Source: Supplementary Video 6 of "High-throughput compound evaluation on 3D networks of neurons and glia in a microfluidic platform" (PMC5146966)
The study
The authors culture human iPSC-derived neurons and glia in Matrigel inside the microfluidic chips of a 96-chip plate (OrganoPlate), and test whether such cultures can be used to evaluate compounds.

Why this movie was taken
It belongs to a calcium imaging compound test; companion movies use plain medium or GABA. Human iCell neurons, day 7 in the gel channel of one chip, are loaded with the calcium dye Fluo-4 AM. Warmer colours mean higher intracellular calcium. Wide-field imaging, 20x, acquired at 20 Hz, bleach-corrected. A single strip is shown, labelled "Baseline" first and "TTX" later. Baseline was recorded for 30 s; recording was halted, medium with 1 µM tetrodotoxin (TTX), a toxin acting on voltage-gated sodium channels, was added, and recording resumed 30 s after addition. The clock reads 00:00 in the first frame and 00:30 in the last, so it probably restarts for the TTX part; the pause is not filmed. No scale bar is visible.

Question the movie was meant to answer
How does calcium activity across the culture compare before and after TTX is added?

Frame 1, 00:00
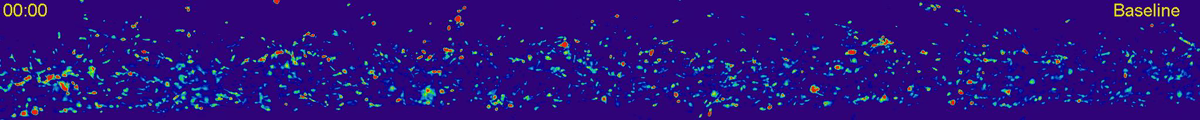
Human iPSC-derived neurons, a week into culture in Matrigel, are loaded with Fluo-4 and imaged at rest before any compound is added. When such a neuron fires, voltage-gated sodium channels drive the action potential, the depolarisation opens voltage-gated calcium channels, and calcium enters the soma and neurites faster than pumps and buffers clear it. Fluo-4 therefore reports spiking indirectly, as a quick rise and slower decay. TTX plugs the sodium channel pore, so it tests how much of the calcium activity depends on sodium spikes, whether generated within a cell or driven by its synaptic partners. iCell neurons are known to be 85-90% GABAergic with 10-15% glutamatergic cells, and in flat cultures their spontaneous spiking peaks at about one week (PMC8395001), so day 7 is a good time to look for activity even if synapses are still immature.

At this moment hundreds of cells carry signal along the gel channel, most densely through its middle and one side. The close-up resolves rounded somata and elongated or curved profiles, probably bipolar cells or stretches of neurite. Most cells sit at low to moderate signal while a scattered minority are much brighter. A single frame cannot say which are firing. Another recording of this study was shown after subtracting each point's minimum; if that was done here, brightness is the excess over that minimum and not resting calcium. Transients over the coming seconds will decide.

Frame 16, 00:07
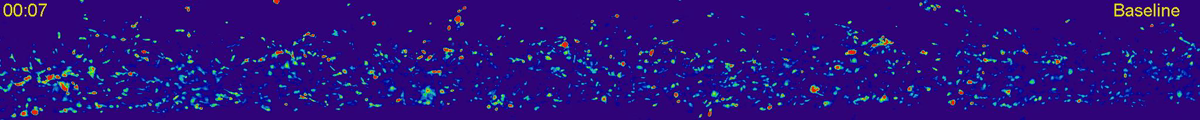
The neurons are already firing one by one, some recovering from calcium rises that peaked at or before the start and others starting new ones. Near one end of the channel, a small round cell loses about half its Fluo-4 signal within three seconds and keeps declining to 00:07. An elongated neuron farther in, and the process leading off it, decay in the same way, halving in about four and a half seconds. These falls fit calcium-channel closure after firing, with pumps and exchangers lowering cytosolic calcium. Adjacent somata hold steady, so uneven bleaching or bleach correction is a poor explanation.

Rises are recorded too. Past mid-channel, one cell doubles its signal between 00:01 and 00:02 and is back near its starting level by about 00:06, the quick rise and slow decay expected of a spike or short burst. Nearer the middle, another climbs more gradually from about 00:02 to 00:06, which would fit repeated spikes adding up or slower calcium entry.

These cells peak at different times and most of their neighbours do not change, so the activity is sparse and uncoordinated, with no culture-wide burst. The brightest cells mostly stay bright, which argues against each being caught in a single brief transient.

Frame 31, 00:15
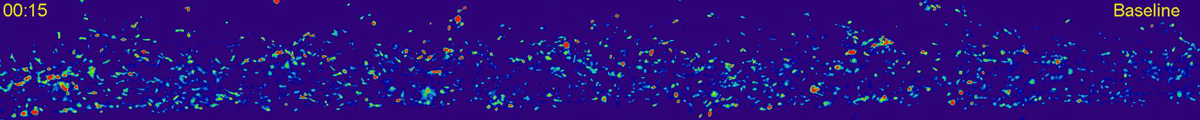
Neurons keep firing on separate schedules, so the baseline is active although most cells hold steady at any one moment. The elongated neuron that was decaying at the start fires again: its signal doubles within about a second at 00:09-00:10, its process brightens with it, and both fade over the next few seconds. Near the same end, the small round cell gives a short, weaker rise at 00:12. Toward the other half of the channel, the cell that fired at 00:02 fires again at 00:11, and a near neighbour rises at about 00:12. Another soma near mid-channel rises at 00:10.

The fast onset and slower decay fit calcium entering during a spike or short burst and then being pumped out. The second events in these neurons, roughly nine to twelve seconds after the first, suggest intrinsic firing or recurrent synaptic input; the recording is too short to call them pacemakers. Some twenty clear rises occur along the channel in this interval, scattered in time and place, as would be expected if coupling between cells is weak.

Many bright cells barely change. Their steady level may be heavy dye loading, chronically raised calcium or the way the recording is displayed, and should not be counted as sodium-channel-dependent activity.

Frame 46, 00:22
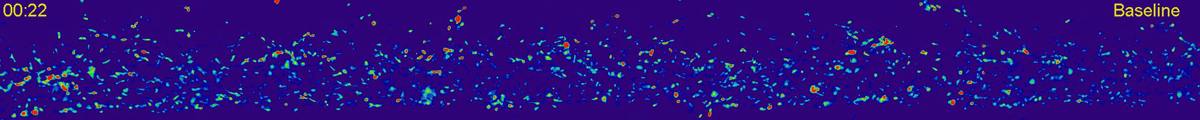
Sparse, asynchronous firing continues, and now shows clearly near the far end of the channel. There, a small elongated cell brightens within about a second at 00:15-00:16, fades over the next few seconds, then brightens again at 00:22. A second elongated cell farther along is raised with it at 00:16 and decays, but does not clearly join the second event. Between 00:17 and 00:19 a previously dark soma and the thin process beside it light up together and remain raised to 00:22.

Fast onset with slow decay fits calcium entry during a spike or short burst, followed by slower extrusion. The joint rise of soma and process fits a depolarisation spreading through one neuron, and its plateau may be sustained firing. Repeats in one cell suggest intrinsic pacing or recurrent input; the single shared rise could be synaptic or chance. Release from internal stores is also possible.

Elsewhere the active cells go on: the neuron past mid-channel that fired at 00:02 and 00:11 rises again at 00:17 and 00:21, and the small round cell near the opposite end rises at 00:18. Most neighbours stay steady and no burst recruits them. The steady supply of transients, some twenty in these seven seconds, gives TTX something to abolish.

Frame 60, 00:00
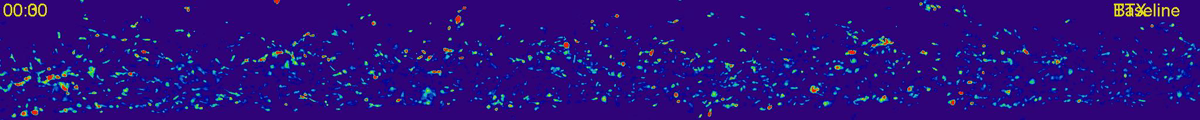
Several neurons are still firing as baseline ends. Near the far end, the soma that lit up with its process is raised at 00:22 and 00:23, falls to a faint level by 00:26, rises again by 00:27 and is still raised at 00:29. The process dims and recovers in step, which fits spikes or bursts spreading through one cell rather than a purely local calcium release. Its two onsets are about eight or nine seconds apart. Toward the opposite end, the elongated neuron with a process fires at 00:22 and again at 00:27, five seconds apart, whereas its earlier gap was twelve seconds or more; the small round cell near it rises at 00:23 and 00:27. These uneven intervals suggest irregular firing or variable synaptic drive more than a fixed clock.

Many bright neighbours hold steady, and no culture-wide rise appears, so this firing recruits few visible partners.

The current frame superimposes the Baseline and TTX labels and clocks, so it probably blends the two recordings. Any partial dimming here therefore cannot be credited to sodium-channel block; whether these neurons go on firing under TTX is the useful test.

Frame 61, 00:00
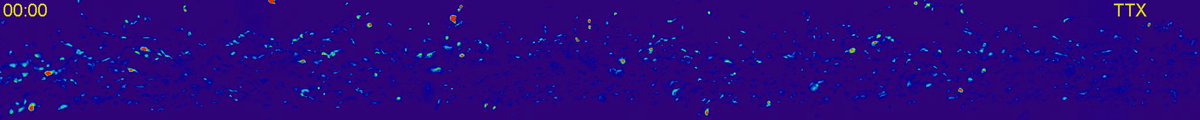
The culture enters the TTX recording with much lower displayed Fluo-4 signal: summed along the channel it is about half the end-of-baseline level, with a similar loss in every third of its length, and most somata and elongated profiles in the dense region are now faint or lost. This happened across the unfilmed pause, so its time course is unknown.

TTX should block sodium spikes and the calcium entry they trigger, which could lower calcium in tonically firing cells. But many of the dimmed cells had been steady through baseline, so lost spiking alone probably does not explain so broad a drop. The cells have also shifted by roughly half a soma, and bright patches now sit beside the old ones, not on them, as expected if each point's minimum was subtracted from a sample that moved. A bright remnant is therefore not proof that a cell kept high calcium without spikes, and a dark spot is not proof that it lost calcium. Dye loss or focus change could add to the fall.

In the companion movie given plain medium, cells stay almost in place and signal hardly changes across the same pause, so adding liquid need not cause such a drop, though that display differs. The fairer test is whether transients return in the coming seconds.

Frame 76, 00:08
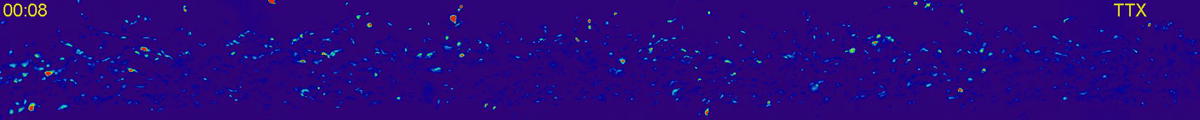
Strong calcium transients have stopped under TTX: no cell along the channel makes a rise of the usual baseline size in the first seven seconds, whereas at baseline about a dozen occurred over the same stretch of the clock. That is what sodium-channel block should do if those transients were spike-driven. Most somata and elongated profiles in the close-up hold their Fluo-4 signal.

One neuron is an exception. At the site of the small round cell that pulsed repeatedly at baseline, a faint soma-sized signal is raised at the start, disappears at about 00:05, returns by 00:06, drops at 00:07 and is back by 00:08. Its swings are far smaller than before, yet it is still switching calcium entry or release on and off. Calcium-channel depolarisation, store release, or sodium channels not yet fully blocked in the gel could each do this.

Nearby, a small spot beside a brighter soma, probably its neurite or a touching cell, fades between 00:01 and 00:04 and stays dark while the soma barely changes. Pumps and exchangers are probably clearing calcium that entered before recording resumed, and clearance does not need sodium channels.

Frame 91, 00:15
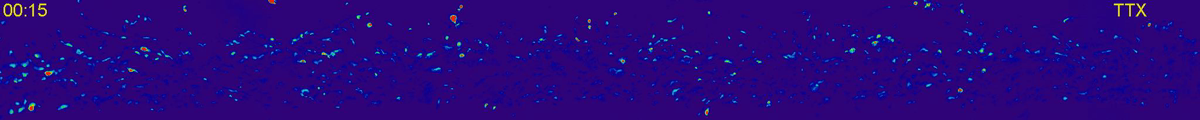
One neuron makes the strongest calcium rise seen so far under TTX. Midway along the channel, a cell that had become dark lights up between 00:10 and 00:11, stays raised for about two seconds and decays almost to background by 00:15. Allowing for the small shift of the sample, it is probably the rounded cell that fired at about 00:10, 00:20 and 00:24 of baseline beside the same small soma. That soma keeps its signal throughout and no other neighbour joins, so the event stays within one cell.

The quick onset and few-second decay resemble baseline transients, with a slightly broader top. Calcium-channel depolarisation or release from internal stores would need no TTX-sensitive sodium channel; a sodium spike burst is also possible if the toxin had not fully penetrated the gel here.

Near one end, the faintly pulsing neuron is raised from 00:08 to 00:12 and then goes dark to about 00:15, so its on-off cycling continues at low amplitude. Elsewhere most neurons hold steady. Some twenty strong rises occurred in this part of the baseline clock and only one occurs now, so strong calcium activity is greatly reduced, not abolished.

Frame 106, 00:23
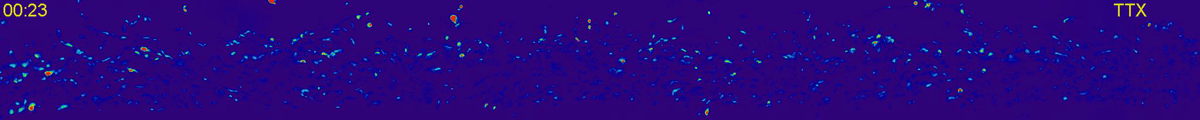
Strong transients stay absent from 00:15 to 00:23, but several neurons still make small calcium rises under TTX. Near the far end, the small elongated cell that fired at 00:16 and 00:22 of baseline brightens around its margin from 00:17 to 00:18 and fades by about 00:20. Toward the opposite end, a faint soma rises within about a second at 00:19 and decays over the next two. The faintly pulsing round neuron near that end is raised from 00:15 to 00:17, dark until 00:21, and raised again at 00:22.

These events keep the quick rise and slower decay of baseline transients but are only a fraction of the size of the large ones. They could be depolarisations carried by calcium channels, or store release, once sodium spikes no longer amplify them; incomplete block, or cells lying slightly out of focus, could also make them small.

Some twenty strong rises filled this part of the baseline clock, so their loss fits sodium-channel block. In the companion movie, neurons given plain medium go on firing at nearly their former rate, so adding liquid alone is an unlikely cause. The isolated mid-channel event does not visibly recur.

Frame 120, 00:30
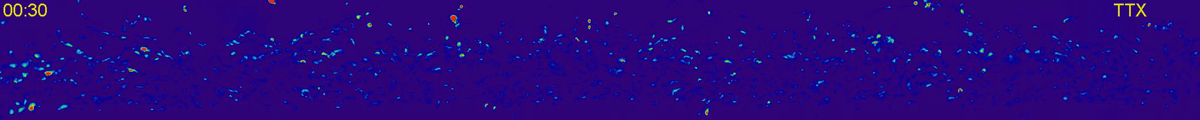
Small calcium rises continue to the end of the TTX recording, with no return of strong baseline-type transients. Near mid-channel, a faint cell brightens within about a second at 00:22-00:23 and decays over several seconds. The faint soma that rose at 00:19 rises again at 00:27. The pulsing round neuron near one end is raised until 00:24, again from 00:26 to 00:28, and then dark. Most other neurons change little or drift slowly.

This closes the comparison. About 70 strong rises in some 40 places at baseline become a single clear one under TTX, while neurons given plain medium in the companion movie keep about nine-tenths of theirs. Counting weaker fluctuations, active sites fall from about 210 to about 30, against a modest fall with plain medium. So most of the activity probably depended on sodium spikes, as in flat iCell cultures, where 0.1 µM TTX cut recorded spikes to about a quarter (PMC8395001). A small residue needs another source: calcium-channel depolarisation, store release or incomplete block.

The evidence is one chip per condition, and the sample shift or a focus change could have shrunk some signals. The lower overall signal is weaker evidence than the lost transients.

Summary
Neurons spike when voltage-gated sodium channels open; the depolarisation opens calcium channels, and pumps and exchangers then clear the calcium that entered. Fluo-4 follows that calcium, so it reports spiking indirectly. At baseline, scattered neurons fired asynchronously from the first seconds to the last: one past mid-channel rose at 00:02, 00:11, 00:17 and 00:21, an elongated neuron with a process at 00:10, 00:22 and 00:27, and a soma with its process at 00:18 and 00:27. No culture-wide burst appeared. When recording resumed in TTX, displayed signal was about half, and the cells had shifted by roughly half a soma. Strong transients were gone except for one mid-channel neuron at 00:10-00:13. A few cells kept making small rises, among them a round neuron near one end that pulsed on and off throughout. This fits loss of most sodium-spike-driven calcium entry, with a small TTX-resistant or incompletely blocked residue.

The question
Calcium transients become much rarer and smaller after TTX. About 70 strong rises in some 40 places occur in the 30 s of baseline, spread from 00:01 to 00:29, against one clear event under TTX, at 00:10-00:13. Including weak fluctuations, active sites fall from about 210 to about 30. In the companion movies, plain medium leaves strong rises almost unchanged (65 before, 58 after) and GABA lowers them (38 to 9), so adding liquid is an unlikely cause. Displayed signal also falls by about half, as baseline 00:29 against TTX 00:00 shows, at a similar rate along the whole channel. That fall is harder to read, because the cells moved and the display behaves as if each point's minimum had been subtracted; it does not measure resting calcium. The movie answers the before-and-after comparison clearly for transients and only loosely for overall level. Replicate chips are still needed.

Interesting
First, a round neuron near one end that fired at baseline kept pulsing under TTX at low amplitude, switching off at 00:05, 00:07 and 00:12 and on again at 00:06, 00:08, 00:15, 00:22 and 00:26. The pulsing is clear; its cause is not. Calcium channels could carry it: spontaneous calcium activity in the early embryonic mouse gut resists 1 µM TTX, and at later stages an L-type blocker nearly abolishes it (PMC11363105). Store release or poor toxin access are alternatives. Longer TTX exposure, then an L-type blocker or store depletion, would separate these.

Second, baseline rises were no more clustered in time than independent firing would give, so the neurons were at most weakly coupled at day 7. Confidence is moderate, from 30 s in one chip. Blocking glutamate and GABA receptors in longer recordings would show whether firing is intrinsic.

Third, cells steady at baseline dimmed along the whole channel. Loss of tonic sodium-channel-dependent depolarisation is possible, but movement, focus and subtraction are equally plausible; confidence is low. A ratiometric dye recorded continuously through the addition would test it.

